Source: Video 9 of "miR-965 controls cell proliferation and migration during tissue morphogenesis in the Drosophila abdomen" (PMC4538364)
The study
The authors film living Drosophila pupae in which the adult abdominal epidermis forms from small diploid cells, the histoblasts, in place of large polyploid larval epidermal cells. They compare controls, miR-965 mutants and animals with altered levels of candidate target genes, including string (cdc25), a cell-cycle activator.

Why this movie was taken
It covers the growth and migration phase in a pupa overexpressing String in histoblasts under esg-GAL4, with miR-965 itself not mutated. Green is GFP driven by esg-GAL4, used to label histoblasts. Red is not defined in this caption; in the companion growth-phase movies it is histone H2-RFP in nuclei, large in larval epidermal cells and small in histoblasts. Single panel; A (top) and P (bottom) mark anterior and posterior. ADHN and PDHN are anterior and posterior dorsal histoblast nests. The printed clock runs from 22:00 to 41:20 h, probably hours after puparium formation, about 10 min per frame. Scale bar 100 µm.

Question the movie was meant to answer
How do the histoblast nests and the surrounding larval cells behave over this period when String is overexpressed in histoblasts?

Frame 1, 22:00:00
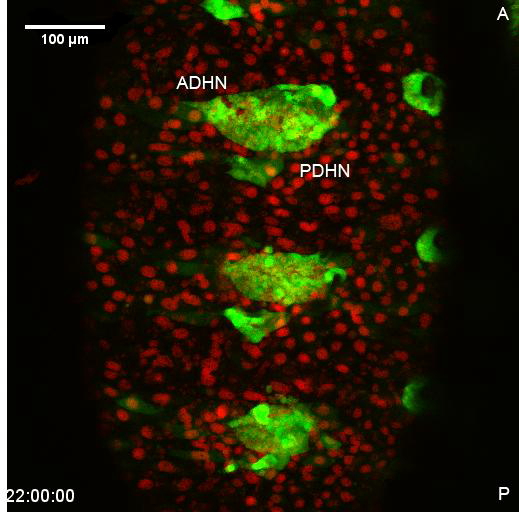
The pupal abdomen is exchanging one epidermis for another. Large polyploid larval epidermal cells still cover most of each segment, while nests of small diploid histoblasts will build the adult epidermis. From other work, histoblasts wait in G2 through larval life, then divide rapidly after pupariation, when ecdysone induces String; this Cdc25 phosphatase lets Cdk1 drive mitosis, and forced String alone makes histoblasts divide prematurely in the larva (PMC2672598). The nests later spread and fuse as neighbouring larval cells die and leave the epithelium. Here esg-GAL4 drives extra String in histoblasts, testing whether forcing this mitotic switch alters nest growth or larval cell replacement.

At 22 h the posterior nests already look abnormal. In the two more anterior complete segments, each broad ADHN has the fine-grained nuclear signal of many small, crowded cells, so proliferation has occurred there. The PDHN behind it covers only about 2,000 µm² and shows no such crowd of small nuclei. A control pupa at the same clock has PDHNs of about 4,000-6,000 µm² packed with small cells. One pupa of each kind and unmatched segments make this a hint that the defect arose before filming. The posterior segment's nest is irregular, and its two parts are hard to separate. GFP is patchy within nests and faint around some larger nuclei nearby, perhaps larval cells with weak driver expression. The lateral GFP-positive rings and crescents are probably spiracular histoblasts.

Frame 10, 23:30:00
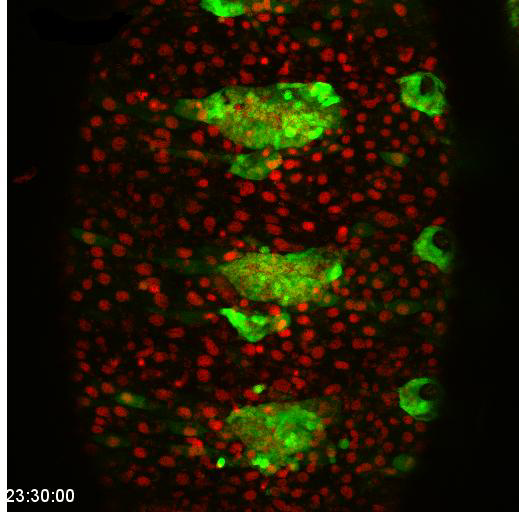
The nests hold their ground over these 90 minutes. Neither ADHNs nor PDHNs clearly enlarge, and larval nuclei still separate them. Extra String therefore causes no visible burst of spreading here. Cdc25 promotes mitotic entry but not cell growth, so divisions could split existing mass without enlarging a nest; individual divisions can't be resolved.

The edges are livelier. At the posterior nest, a strongly GFP-positive mass on the anterior margin breaks into rounded bodies. One of these ends up clear of the nest, while the elongated mass on the posterior margin shrinks. These could be dying histoblasts being shed, or haemocytes carrying engulfed GFP-positive debris; without a death or haemocyte marker I can't choose. They suggest that some of the patchiness I put down to driver activity or thickness comes from discrete bodies. The middle ADHN's hooked tip also becomes compact.

Spindle-shaped, weakly GFP-positive cells with large nuclei persist, supporting some driver activity in larval cells. The fuller spiracular rings probably reflect more flank entering focus.

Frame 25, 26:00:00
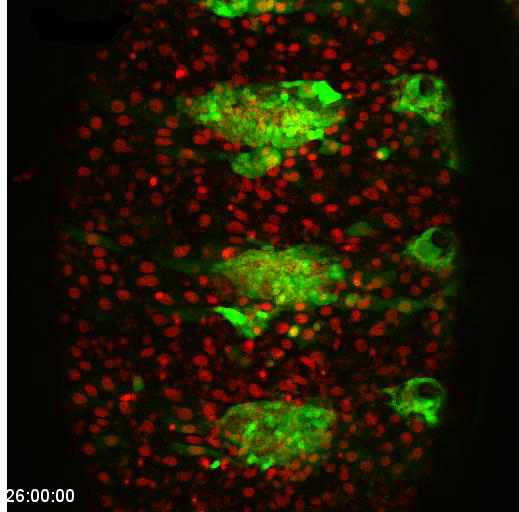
Loss of GFP-positive cells outside the nests now outpaces nest spreading. Several of the large-nucleated, driver-active cells I described as persisting round up: one lateral to the anterior PDHN contracts from a spindle to a compact ball around a condensed-looking nucleus, and another beside the posterior nest rounds up, then shrinks. This fits larval epidermal cells dying or being extruded. Because they express the driver, they probably also receive String, so forced Cdk1 activation could contribute, but normal larval cell removal would look similar.

The middle PDHN loses its large-nucleated lateral portion, and small GFP-positive bodies appear nearby late in the interval. That portion was therefore probably a larval cell rather than histoblasts, so my PDHN outlines overstated nest size.

The ADHNs change little, while the posterior nest fills out slightly. The spiracular rings become jagged and send projections toward the dorsal nests, suggesting early histoblast spreading beyond the focus change I proposed.

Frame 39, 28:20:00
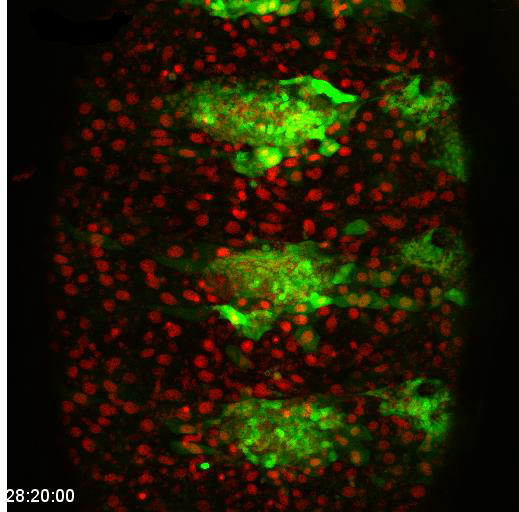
Histoblast sheets now spread faster on the flank than dorsally. The spiracular rings open into ragged, lacy sheets with projections toward the midline, first in the anterior segment and by about 28 h in the posterior one. Behind the anterior spiracle a separate fine-grained GFP-positive sheet enlarges from the flank, probably lateral or ventral histoblasts moving up, although more flank may also be entering focus. Dorsally, the anterior ADHN's strongly GFP-positive lateral margin stretches into a point. Its PDHN touches it through one bright cell, with larval nuclei still between them laterally; in a control pupa of this age the two nests have joined or are joining as sheets of small cells.

The rounded cell lateral to the anterior PDHN is not lost. As a paired body, part GFP-positive and part rich in H2-RFP, it travels about 50 µm to the spiracular sheet, past larval nuclei that stay put. Travel at over 20 µm per hour fits a haemocyte that has engulfed the dying larval cell, though no haemocyte marker shows it. The small bodies beside the middle PDHN vanish within an hour.

Other driver-active cells survive and brighten, including a file of large-nucleated cells running from the middle ADHN's rear lateral corner toward the flank, so driver expression, and probably String, does not kill them promptly. A larval-sized nucleus emerges in the middle PDHN's bright cell; some of this PDHN may be larval cells or abnormally large histoblasts.

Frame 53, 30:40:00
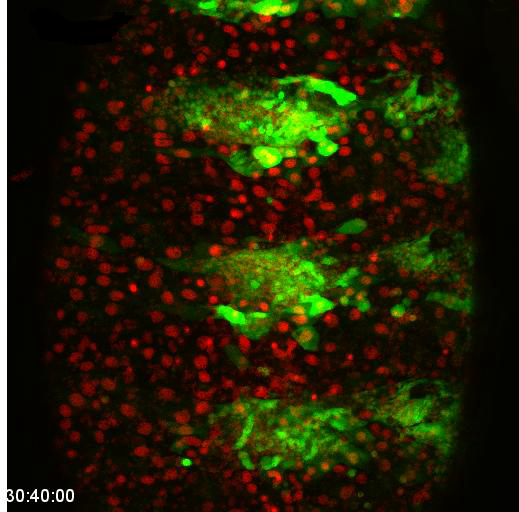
Larval cell removal now comes in a cluster. The file of driver-active, large-nucleated cells between the middle ADHN's rear lateral corner and the flank stays intact until almost 30 h, then contracts and breaks into small rounded GFP-positive bodies within about 50 minutes. This fits apoptosis or extrusion followed by fragmentation, with haemocytes probably clearing the remains; in normal pupae larval death also shifts from isolated cells to clusters after about 25 h (PMC11472926). The cell at the corner itself survives and its GFP keeps rising, so driver level alone does not set the time of death; local cues may matter.

The nests spread only modestly. The anterior ADHN's fine-grained medial edge advances toward the dorsal midline, yet the ADHN-PDHN patch is only about 30% larger than at 22 h, against about 70% in a control pupa. The posterior segment's spiracular sheet almost closes the gap to its dorsal nest, where strongly GFP-positive cells stretch into strands, perhaps histoblasts rearranging or oversized cells caught between smaller ones.

A compact GFP-positive body beside the posterior nest moves about 25 µm medially past larval nuclei that barely shift, so it is probably a motile cell. The PDHNs still do not expand. The anterior one's brightest cell rounds up around its large nucleus but persists, strengthening the suspicion that these are larval cells or abnormal histoblasts.

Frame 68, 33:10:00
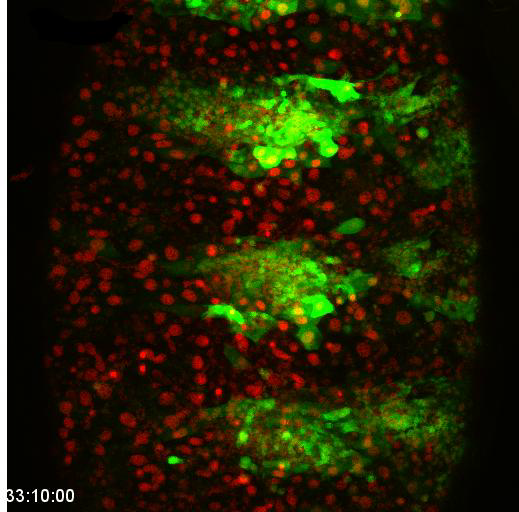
Small histoblast nuclei now overrun the flank. They spread in from the lateral edge around and between the spiracular sheets, while larval nuclei on the anterior flank fall from roughly 20 to 12, so the replacement that lags dorsally proceeds here. In the posterior segment the spiracular and dorsal sheets meet: GFP-positive, fine-grained tissue becomes nearly continuous between them by 33 h in the front part of the segment, with large nuclei remaining further back. In the anterior segment, the ADHN's medial edge loosens and spreads further toward the midline, and thin processes link the area of its bright lateral cell to the spiracular sheet.

The PDHNs still fail to expand. The middle one's bright medial cell frays into short protrusions toward the midline. A second large-nucleated cell, at the ADHN's rear lateral corner rather than in the PDHN, fills out into a bright polygon. It was hardly visible at 22 h and has brightened steadily, so rising driver activity, not just GFP left over from the early nest, marks these large cells. They are alive and active, but behave as individuals rather than a dividing sheet.

In the posterior nest a bright strand brightens at its rear end and looks beaded after 32:40 without clearly breaking up, so its fate is open. Larval nuclei still fill the gaps between segments; a few compact, bright ones medially may be dying.

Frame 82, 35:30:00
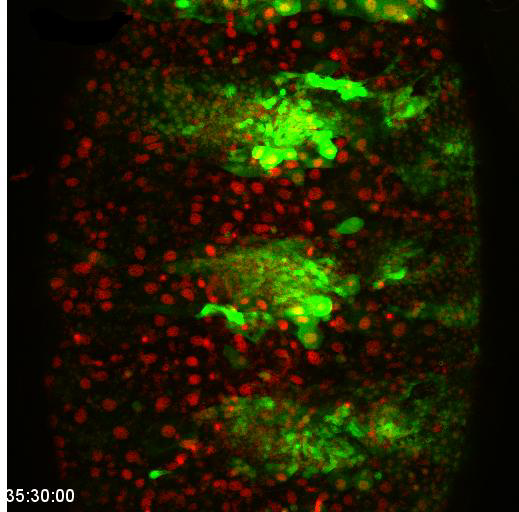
The larval epidermis itself is now on the move. Larval nuclei medial to the posterior nest slide backward by roughly 10-20 µm, and those beside the middle nest by less, while nuclei between the anterior and middle dorsal nests stay put. In normal pupae larval cells crawl on apical lamellipodia, first backward and from about 28 h toward the midline (PMC3314956); a control pupa in this study makes a larger backward slide that is under way by 31-33 h, so the movement here may be late or slow. Small nuclei with little GFP now cover most of the flank, probably histoblasts that express the driver weakly. The anterior ADHN's medial margin thins into a loose field of small cells nearer the midline, and compact, bright larval nuclei medially come and go, fitting piecemeal death or extrusion.

The large driver-active cells persist. The middle PDHN's medial cell draws its frayed edge into a smooth arch, and the cell at the middle ADHN's rear lateral corner rounds up around its large nucleus, so rounding alone does not predict prompt death. The posterior nest's bright strand reforms, then fades between 35:10 and 35:30.

Beside that nest, the detached GFP-positive body shares the larval field's backward slide but also moves some 20 µm medially, more than its neighbours, rounding and then stretching. That favours a motile cell, possibly a haemocyte carrying debris. A narrow GFP-poor cleft widens behind the bridge between dorsal and spiracular tissue, so their contact is partial.

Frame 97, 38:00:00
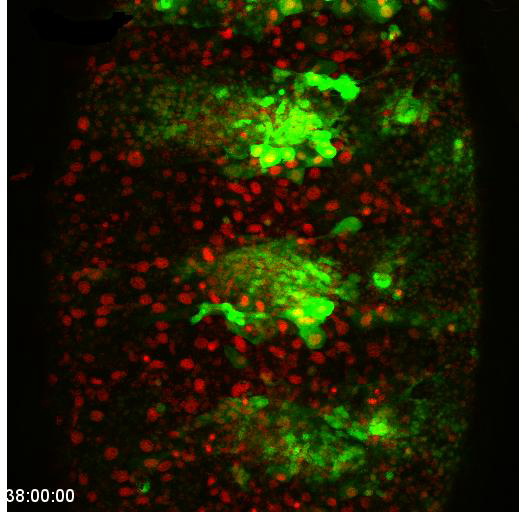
The histoblast front and the larval field now trade places most clearly in the anterior segment. The ADHN's loose field of small nuclei reaches further toward the midline, and the larval nuclei just ahead of it become sparse, roughly half their earlier number. The middle ADHN hardly advances and still faces dense larval nuclei, so replacement under extra String remains uneven between segments. Around the posterior and middle nests the medial larval cells keep sliding backward, some 10-25 µm in this interval, without the space behind them being filled as fast.

A branched body beside the posterior nest, carrying H2-RFP and a little GFP, stretches until about 36:00, then draws back into a compact oval by 36:40 and persists. It could be a driver-active larval cell whose nucleus is squeezed as it moves, or a haemocyte; it is not cleared. The motile GFP-positive body now mostly keeps pace with the sliding larval field, rounds up, then dims and turns ragged, which fits either a phagocyte degrading its load or a dying cell.

The large driver-active cells still resist removal. The middle PDHN's medial cell pushes a forked tip toward the midline, while the oval cell between the anterior and middle segments grows a thin process. In the middle spiracular region, an elongated cell rounds up, perhaps preceding extrusion, as the surrounding GFP-positive tissue dims.

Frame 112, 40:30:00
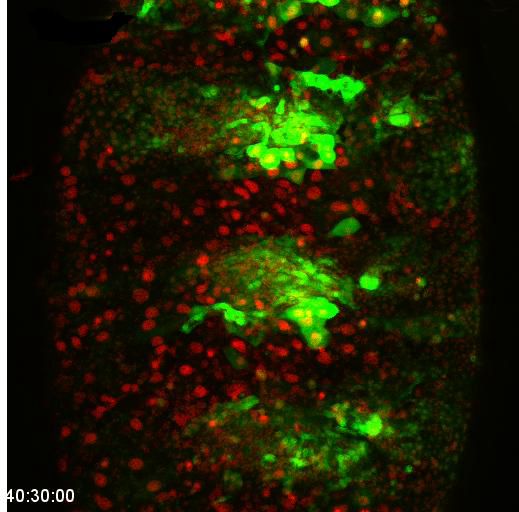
Larval cell removal is now concentrated at the histoblast fronts. Along the posterior nest's medial margin, compact, bright H2-RFP bodies cluster around 39:20 and mostly disappear by 40:30, while granular H2-RFP patches appear ahead of that margin and lateral to the anterior PDHN. This sequence fits larval nuclei condensing and fragmenting, with haemocytes probably carrying the debris. The GFP-positive body I followed earlier is lost by 38:50.

The anterior ADHN's loose field of small nuclei spreads further medially as its GFP dims, perhaps through thinning or weaker driver activity. The middle ADHN barely advances and still faces larval nuclei, so extra String has not made replacement uniform.

The middle PDHN's medial cell stretches toward the midline and its leading part dims to an outline, yet it stays intact. The rounded cell in the middle spiracular region fills in and shifts toward the dorsal nest rather than disappearing, weakening my suggestion that it was about to be extruded. The oval cell between segments retracts its process.

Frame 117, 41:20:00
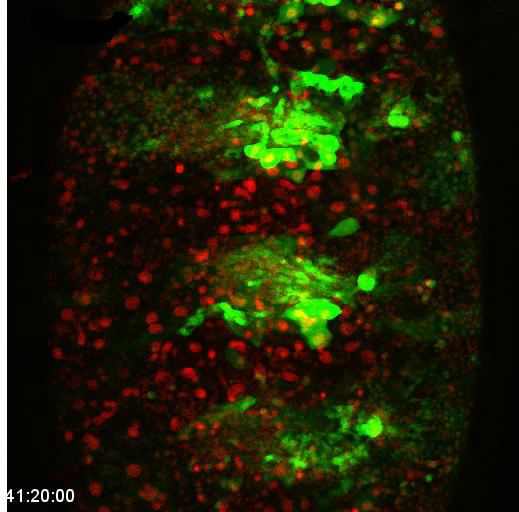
Replacement is still unfinished as the film ends, and dorsal larval cells keep dying one at a time rather than in a wave. Medial to the anterior PDHN, a compact, intensely H2-RFP-positive body appears by 40:50 and lasts to the end, fitting a larval nucleus condensing in apoptosis. Similar bodies beside the posterior nest come and go within minutes, probably debris being cleared or moved. In a control pupa at 40:00, small histoblast nuclei already cover almost all of the dorsal field in view and larval nuclei survive mainly in a band near the midline; here larval nuclei still stand in rows between the segments and ahead of the middle nest.

The middle ADHN still stalls medially, but its lateral edge now almost touches the rounded spiracular cell, so dorsal and flank tissues meet first laterally. In front of the anterior ADHN, a driver-active cell extends a long, thin process toward the preceding segment.

The middle PDHN's medial cell thins further yet survives. Over about 19 h the anterior ADHN and the flank sheets spread, while neither PDHN became an expanding sheet. Premature division under extra String might have depleted those nests before filming; their small size and lack of crowded small cells from the first frame fit that, but counts across several pupae are needed to show it.

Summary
The pupa replaces its large polyploid larval epidermal cells with small diploid histoblasts, which spread as larval cells die or are extruded. String (Cdc25) promotes mitotic entry by activating Cdk1, but individual divisions were not resolved here.

At 22 h the ADHNs held many small cells, while the PDHNs were already small and lacked a crowd of small nuclei. From about 24 h the spiracular rings opened into lacy sheets, and by 30-36 h small nuclei had spread in from the lateral edge and replaced most larval cells on the flank. The posterior segment's spiracular and dorsal sheets made partial contact by 33 h. Dorsally, the anterior ADHN spread toward the midline from about 30 h as a loose, dimmer field of small cells, while the middle ADHN barely advanced. Driver-active larval cells were lost piecemeal, including a whole file beside the middle ADHN just before 30:40; one dying cell's remains travelled about 50 µm, probably inside a haemocyte. From about 33 h the medial larval field slid backward. Compact H2-RFP bodies near the fronts, especially from 38 h, fit dying larval nuclei. At 41:20 many larval nuclei remained.

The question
With String overexpressed, histoblasts still spread and larval cells still died, but dorsal replacement was slow and uneven: compare 22:00, 33:10 and 41:20. The anterior ADHN-PDHN patch grew about 30% by 30:40 and 45% by 33:10; in the companion control pupa it grew about 70% by 30:40 and more than doubled by 33:30. There, ADHN and PDHN joined as sheets of small cells at roughly 24-28 h and small nuclei covered nearly all of the dorsal field in view by 40:00. Here neither PDHN became a sheet, large strongly GFP-positive cells stood in its place, and larval cells still separated the segments at 41:20. This resembles the uneven, delayed miR-965 mutant film. The comparison rests on one pupa per genotype, so it shows a delay in this animal rather than its usual size. Premature division may have depleted the PDHNs before 22 h; String is known to force histoblasts to divide early (PMC2672598). The film cannot test that.

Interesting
1. Large-nucleated cells at the rear and lateral edges of the dorsal nests grow brighter instead of fading (28:20-41:20). At the middle ADHN's rear lateral corner, mean GFP rises about eightfold from 22 to 38 h. GFP carried over from the early nest cannot explain a rise, so driver activity or protein stability probably increases. The miR-965 mutant film has similar cells; the control nests before 36 h do not. Confidence is high for the rise, low for identity. Test: single-cell tracking, DNA content, and GFP-only controls.

2. A compact, strongly GFP-positive body sits in the spiracular region of all three segments at 41:20. Similar bodies appear on the flank of the miR-965 mutant film after 39 h, so they are probably not specific to String; they may be remodelling spiracle-associated cells. The control's flank is out of view. Confidence is moderate for the pattern, low for identity. Test: tracheal and caspase markers, with z-stacks.

3. The middle PDHN's medial cell extends toward the midline for hours (33:10-41:20) without being removed. It could be an oversized histoblast or a larval cell resisting extrusion. Persistence is clear; identity is not. Test: lineage marking, membrane and caspase reporters, and ablation of the neighbouring larval cells.

